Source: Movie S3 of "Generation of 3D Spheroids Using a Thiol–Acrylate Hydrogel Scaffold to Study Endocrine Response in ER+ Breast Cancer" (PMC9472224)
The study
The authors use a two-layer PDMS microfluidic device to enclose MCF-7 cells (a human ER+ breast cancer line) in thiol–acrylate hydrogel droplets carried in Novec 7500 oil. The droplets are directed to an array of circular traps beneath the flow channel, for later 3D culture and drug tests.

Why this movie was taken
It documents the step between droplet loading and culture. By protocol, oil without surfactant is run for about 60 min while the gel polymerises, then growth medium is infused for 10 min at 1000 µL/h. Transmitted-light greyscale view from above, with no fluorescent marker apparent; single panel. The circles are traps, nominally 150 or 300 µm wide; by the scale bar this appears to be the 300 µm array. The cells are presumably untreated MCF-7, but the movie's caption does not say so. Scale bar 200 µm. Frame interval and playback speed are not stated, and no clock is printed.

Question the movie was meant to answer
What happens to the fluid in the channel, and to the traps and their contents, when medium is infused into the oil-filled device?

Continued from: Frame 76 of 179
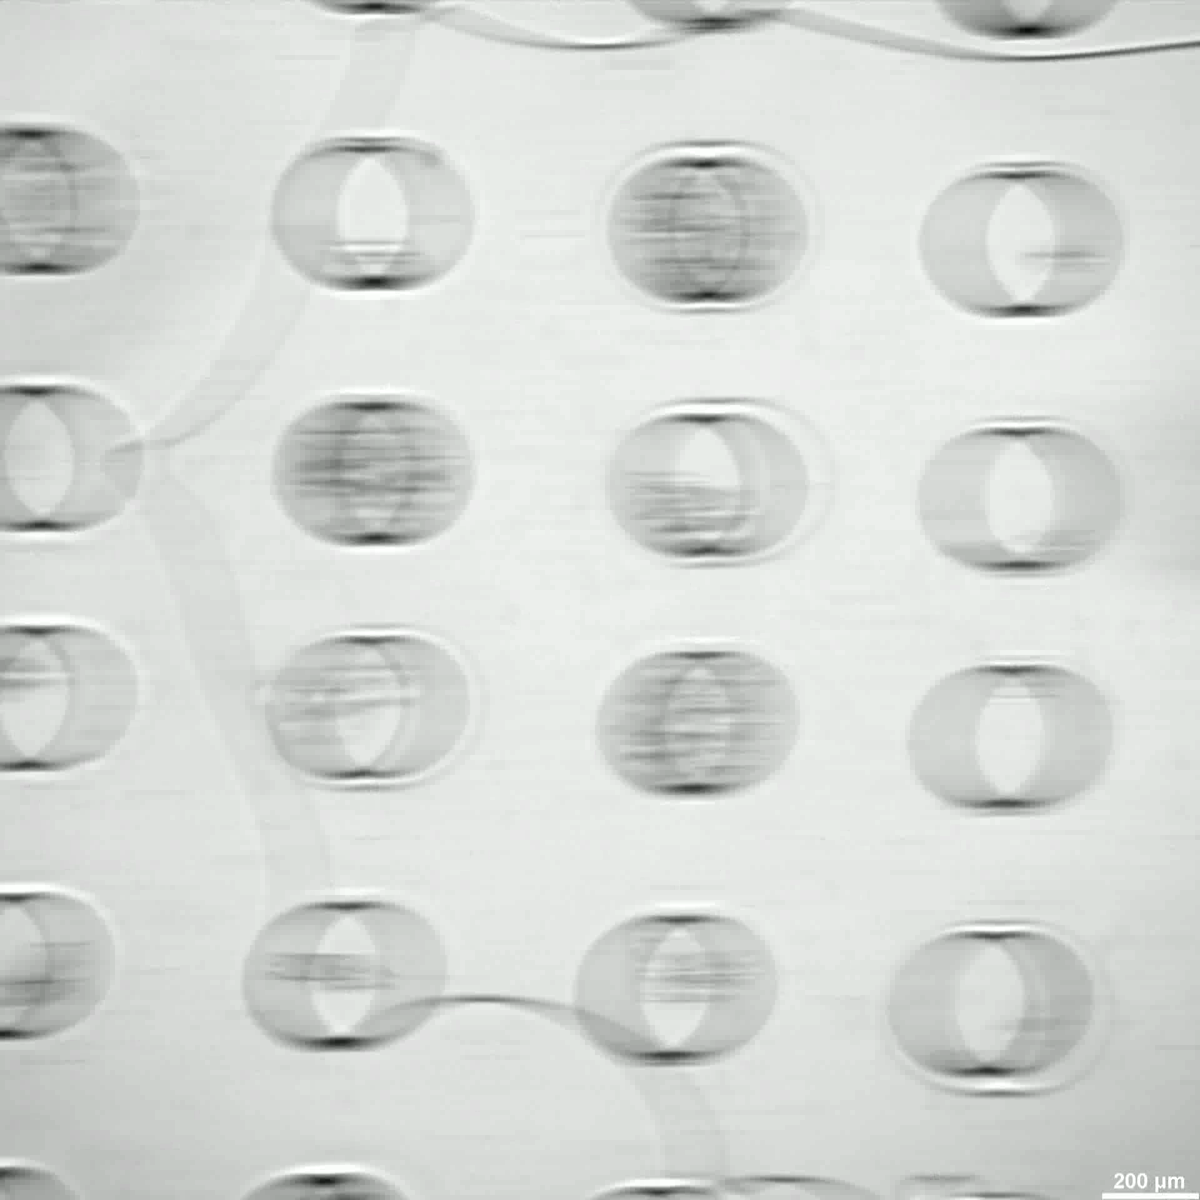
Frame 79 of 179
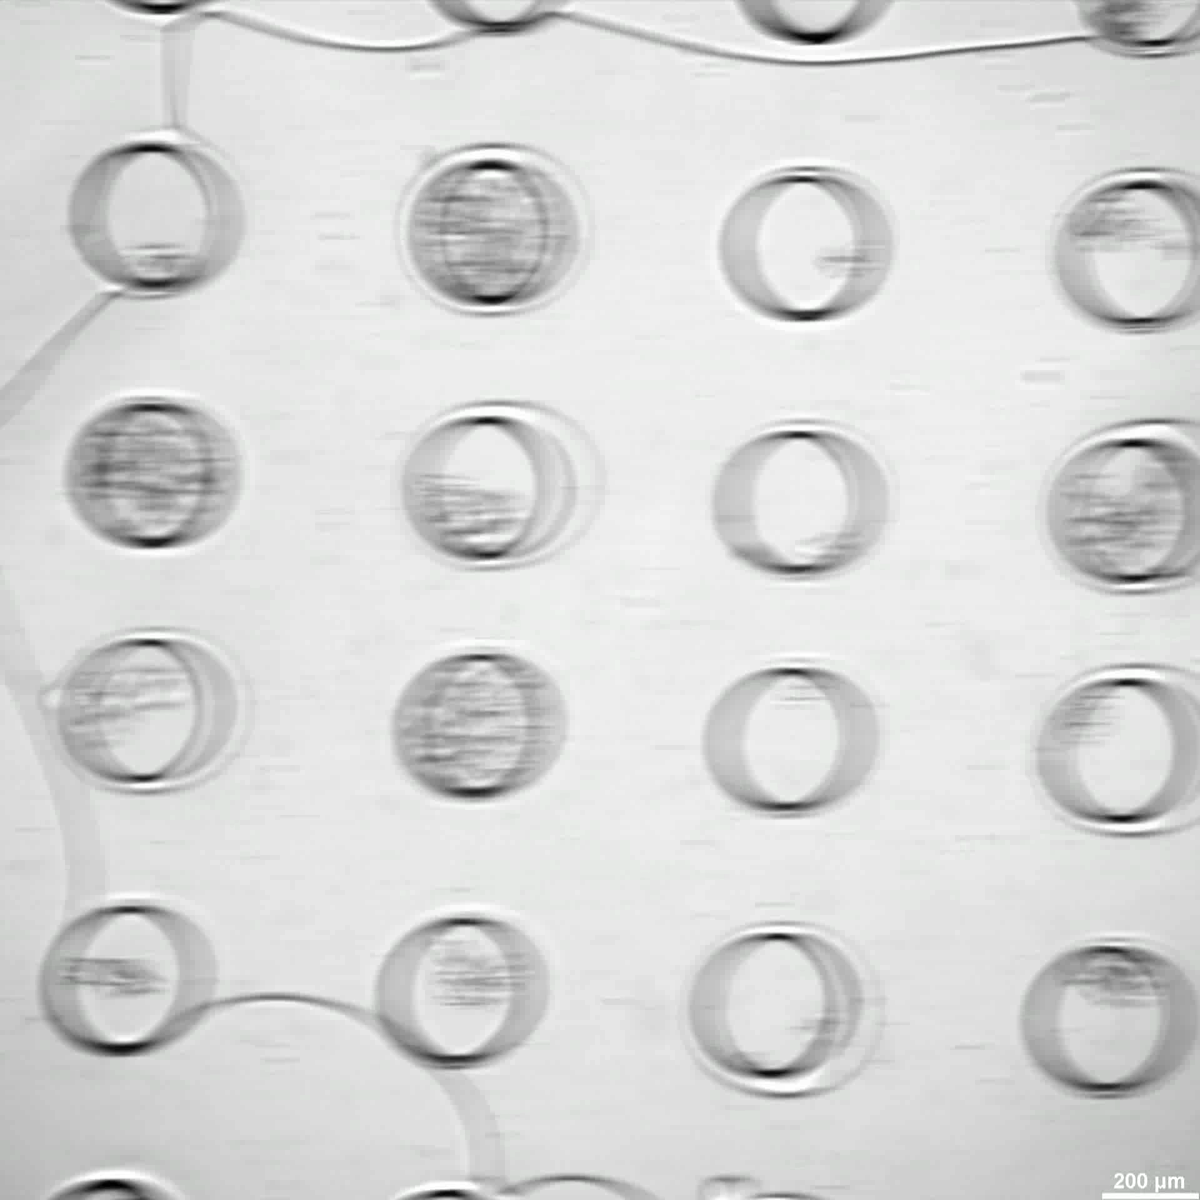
The medium front has now latched onto the sparsely filled trap that lay just ahead of its upper stretch. Where it previously skirted that trap's near rim, it now ends on the top of the rim and resumes from the lower side, having advanced about 50 µm relative to the array. The droplet's trailing face therefore probably meets medium while its leading face is still in oil. Contact between two aqueous phases would favour this capture, although pinning at the trap rim could look the same. The change falls between two distinct images, during stage motion, so its true speed is unknown.

Elsewhere the system mostly waits: the lower stretch rests near the pointed bump with little net advance, and the arc between the fourth-row traps and the long line along the top keep their anchors.

MCF-7 clumps stay within their traps. The newly visible far column, still on the oil side, holds mostly small, wall-hugging groups and one fuller load, further evidence of uneven loading.

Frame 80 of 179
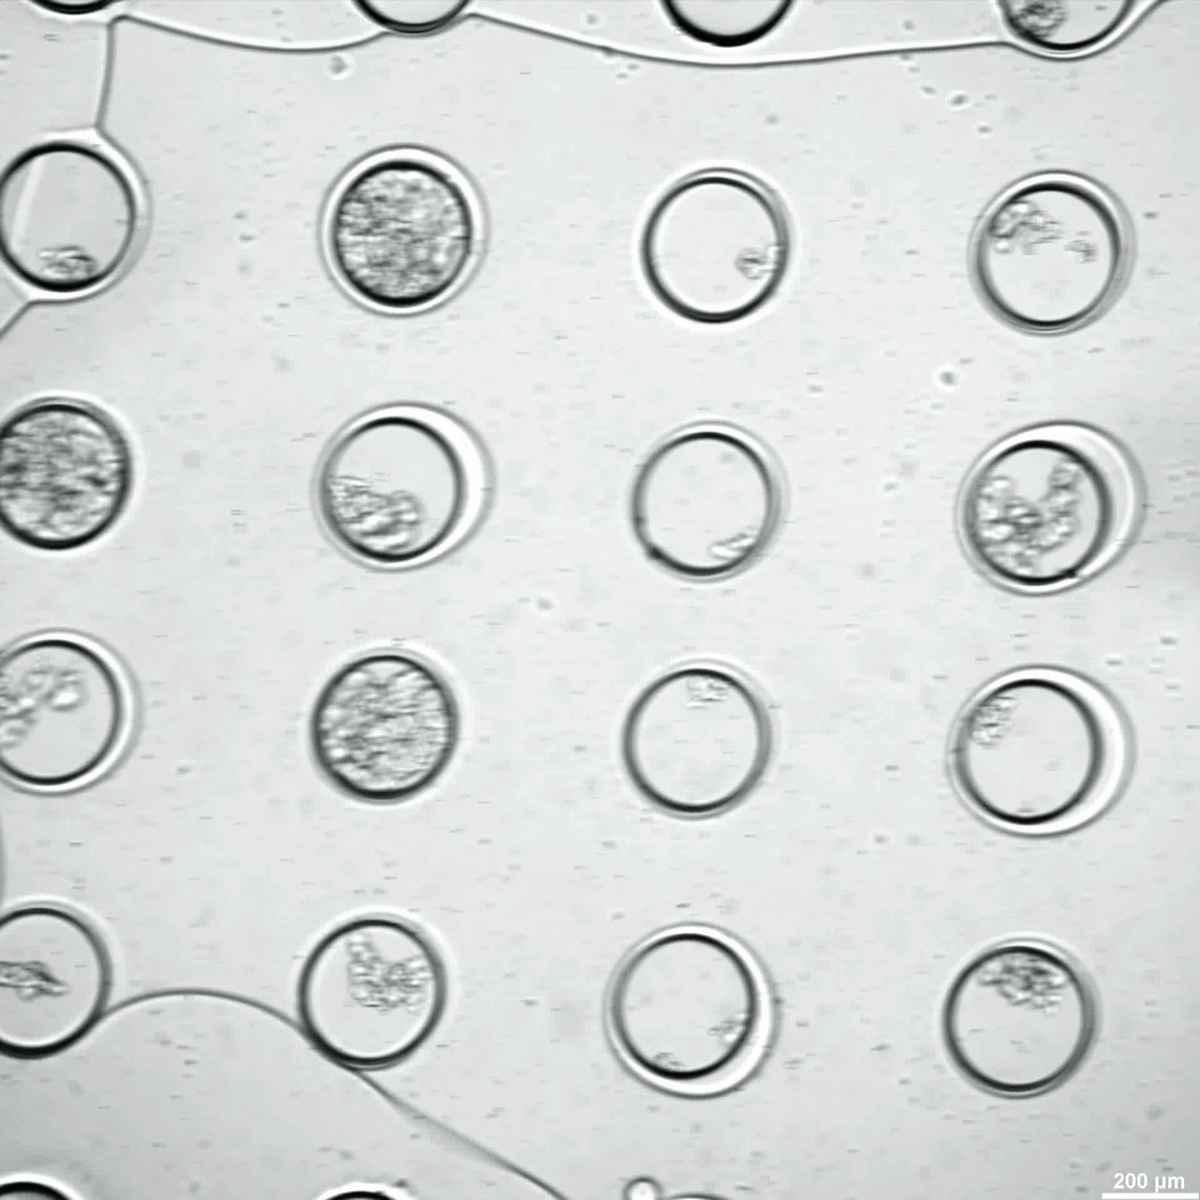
The medium front has released another anchor, a fifth-row droplet at the edge of the view, and swept into the oil corner beyond it. A frame ago the interface dropped almost straight onto that trap, then arched to the next; now it runs directly from the fourth-row trap toward the next column, roughly 170 µm further into the oil relative to the array. The new stretch is faint and doubled while the traps are sharp, so it was probably still moving. The neighbouring arc between fourth-row traps barely changes, so release remains local.

The sparsely filled upper trap keeps both attachments, confirming last note's capture. A thin slanted line inside it may be the interface crossing the droplet's top.

With blur gone, MCF-7 clumps look intact and stay in their traps. In droplets still in oil they lie against different walls, so loading or settling before gelation, rather than medium flow, probably set their positions.

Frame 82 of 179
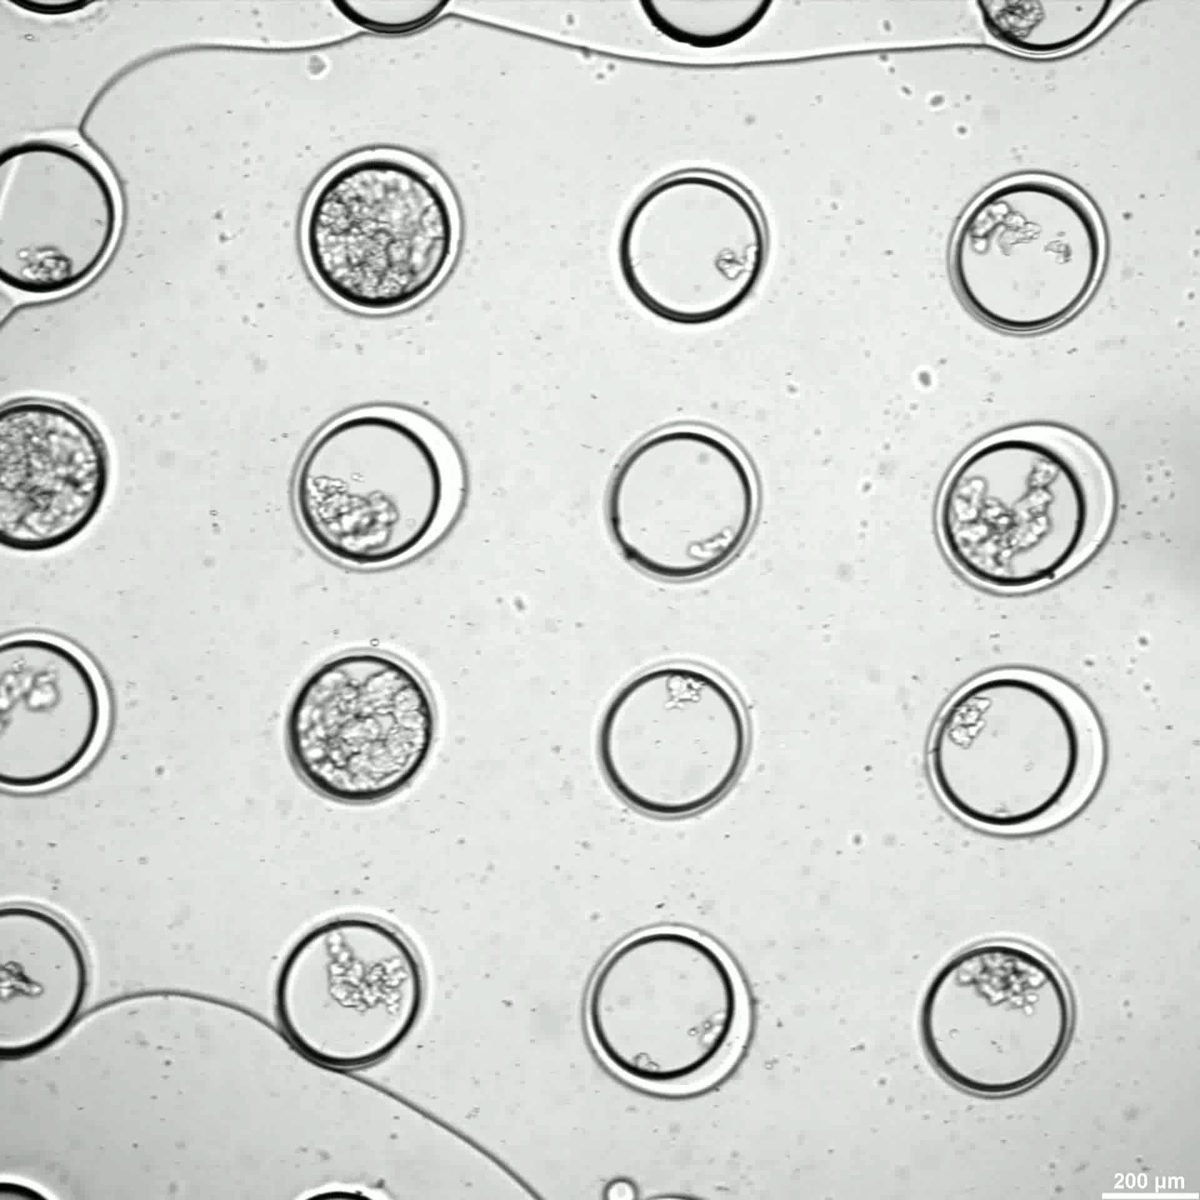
The medium front has slipped off the droplet directly above the captured sparsely filled one, another sudden local release after a short hold. The sharp cusp that joined the interface to that trap is gone, and a single rounded arc now runs from the captured droplet to the topmost trap in view of the next column. It has moved roughly 100 µm into the oil, yet still bows back toward the medium. Since both tension and the higher medium pressure would push the arc forward, it was probably caught mid-recoil.

The stretch freed earlier at the bottom of the view is now a clean curve bulging slightly into the oil between two anchors. That supports the idea that it was still moving, and it now looks closer to a pressure-balanced shape. The other anchors hold.

With the blur gone, the MCF-7 cells in the packed droplets resolve as rounded and tightly apposed, and no clump has shifted, though most in view are still surrounded by oil.

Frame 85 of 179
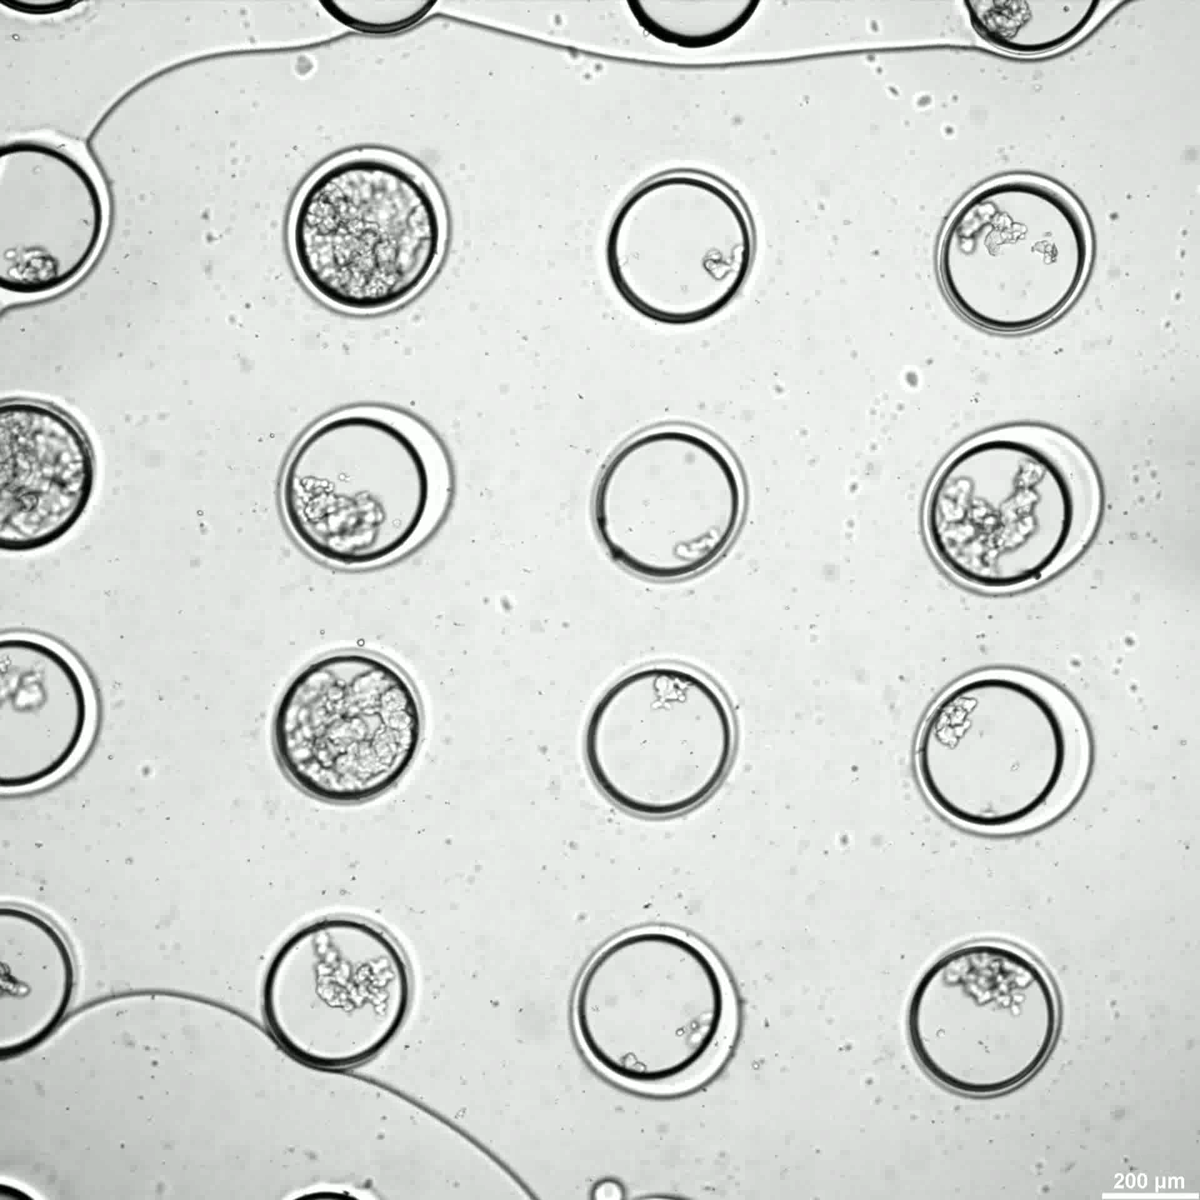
The medium front is still relaxing after its last release. The arc running from the captured sparsely filled droplet to the topmost trap in view of the next column has moved up to roughly 60 µm further into the oil on the array and lost some of its bow toward the medium. Its lower attachment has slid about 50 µm around the droplet's rim. This supports the reading of a freed stretch caught mid-recoil, now probably moving more slowly as its contact line drags around the droplet and the oil in the shallow channel resists being displaced.

The slanted line inside that droplet stays fixed while the outer attachment moves, so it may be a gel edge or oil film rather than the interface crossing its top.

At the lower end, the free stretch bulges perhaps 25 µm further, while the arc between the fourth-row traps and the line along the top hold. MCF-7 clumps are unmoved; most in view still sit in oil, so their stillness says little yet about resistance to the passing front.

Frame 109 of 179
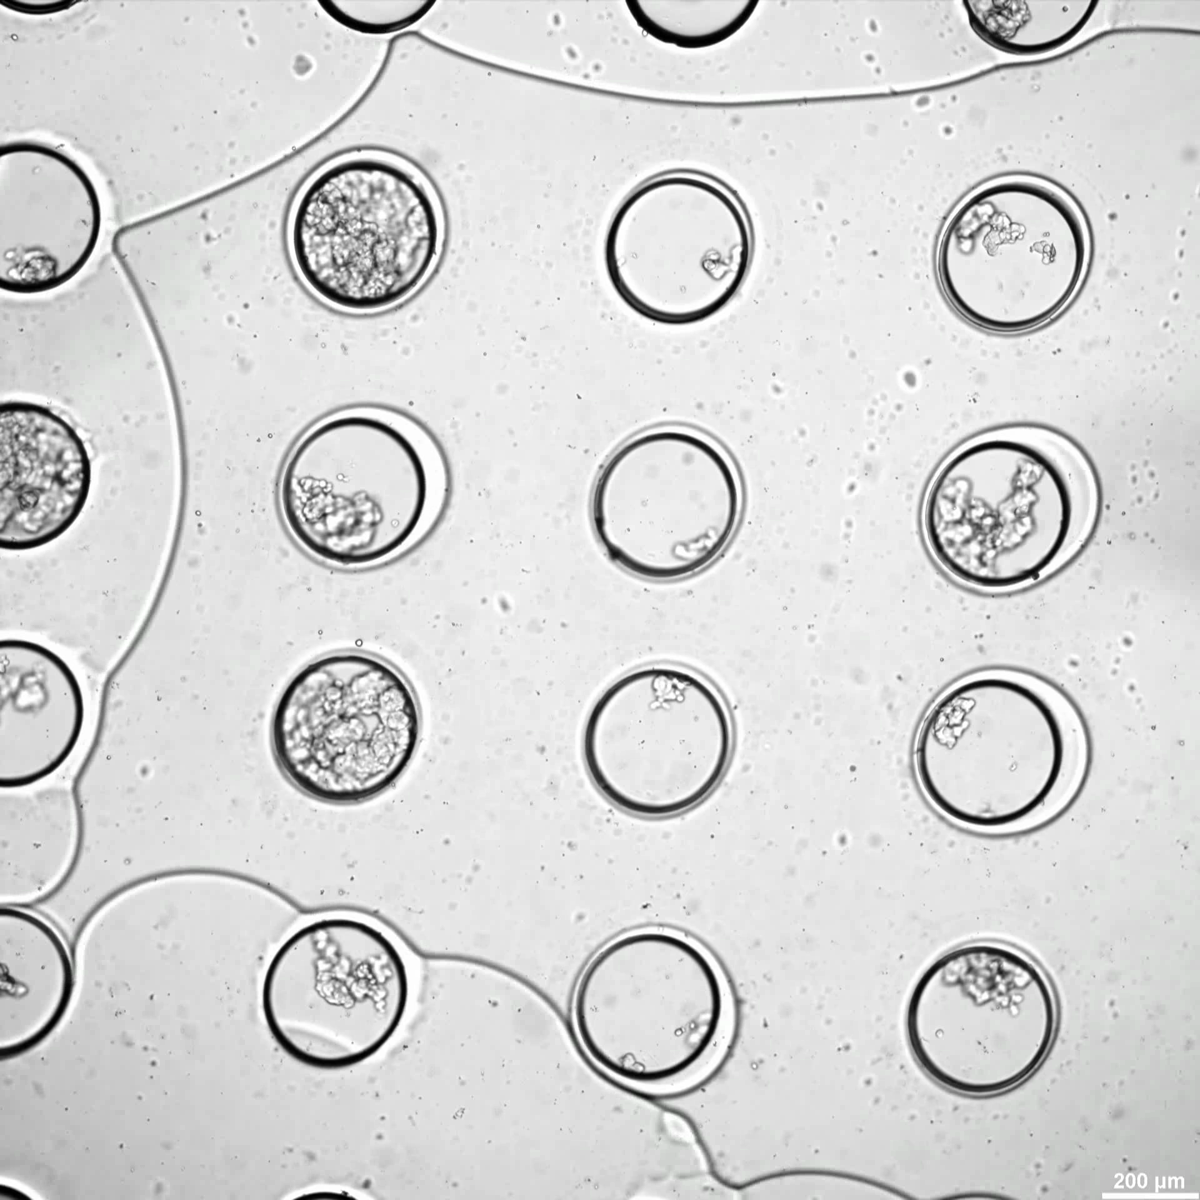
Medium is now closing around the nearest column of droplets, mixing sudden releases with slow creep. Within one image step the front both bypasses the packed, wall-to-wall droplet and wraps the trailing side of a clump-bearing droplet in the next column. Afterward its free segments bulge further, the lower one until it meets the trailing side of the next sparsely filled droplet. At the captured sparse droplet in the nearest column, the two attachments have converged on a cusp at its leading side, the configuration that preceded earlier releases, so this anchor is probably near failure.

As the clump-bearing droplet meets medium, a curved line appears inside its trap, then stays put. That fits an exposed gel edge or trapped oil film rather than a moving interface.

Lower down, the front pushes a small bead about 200 µm to the next droplet and stretches it there; it is probably a loose aqueous satellite.

Both swept MCF-7 clumps keep their arrangement, a stronger test of retention than the unmoved clumps still in oil.

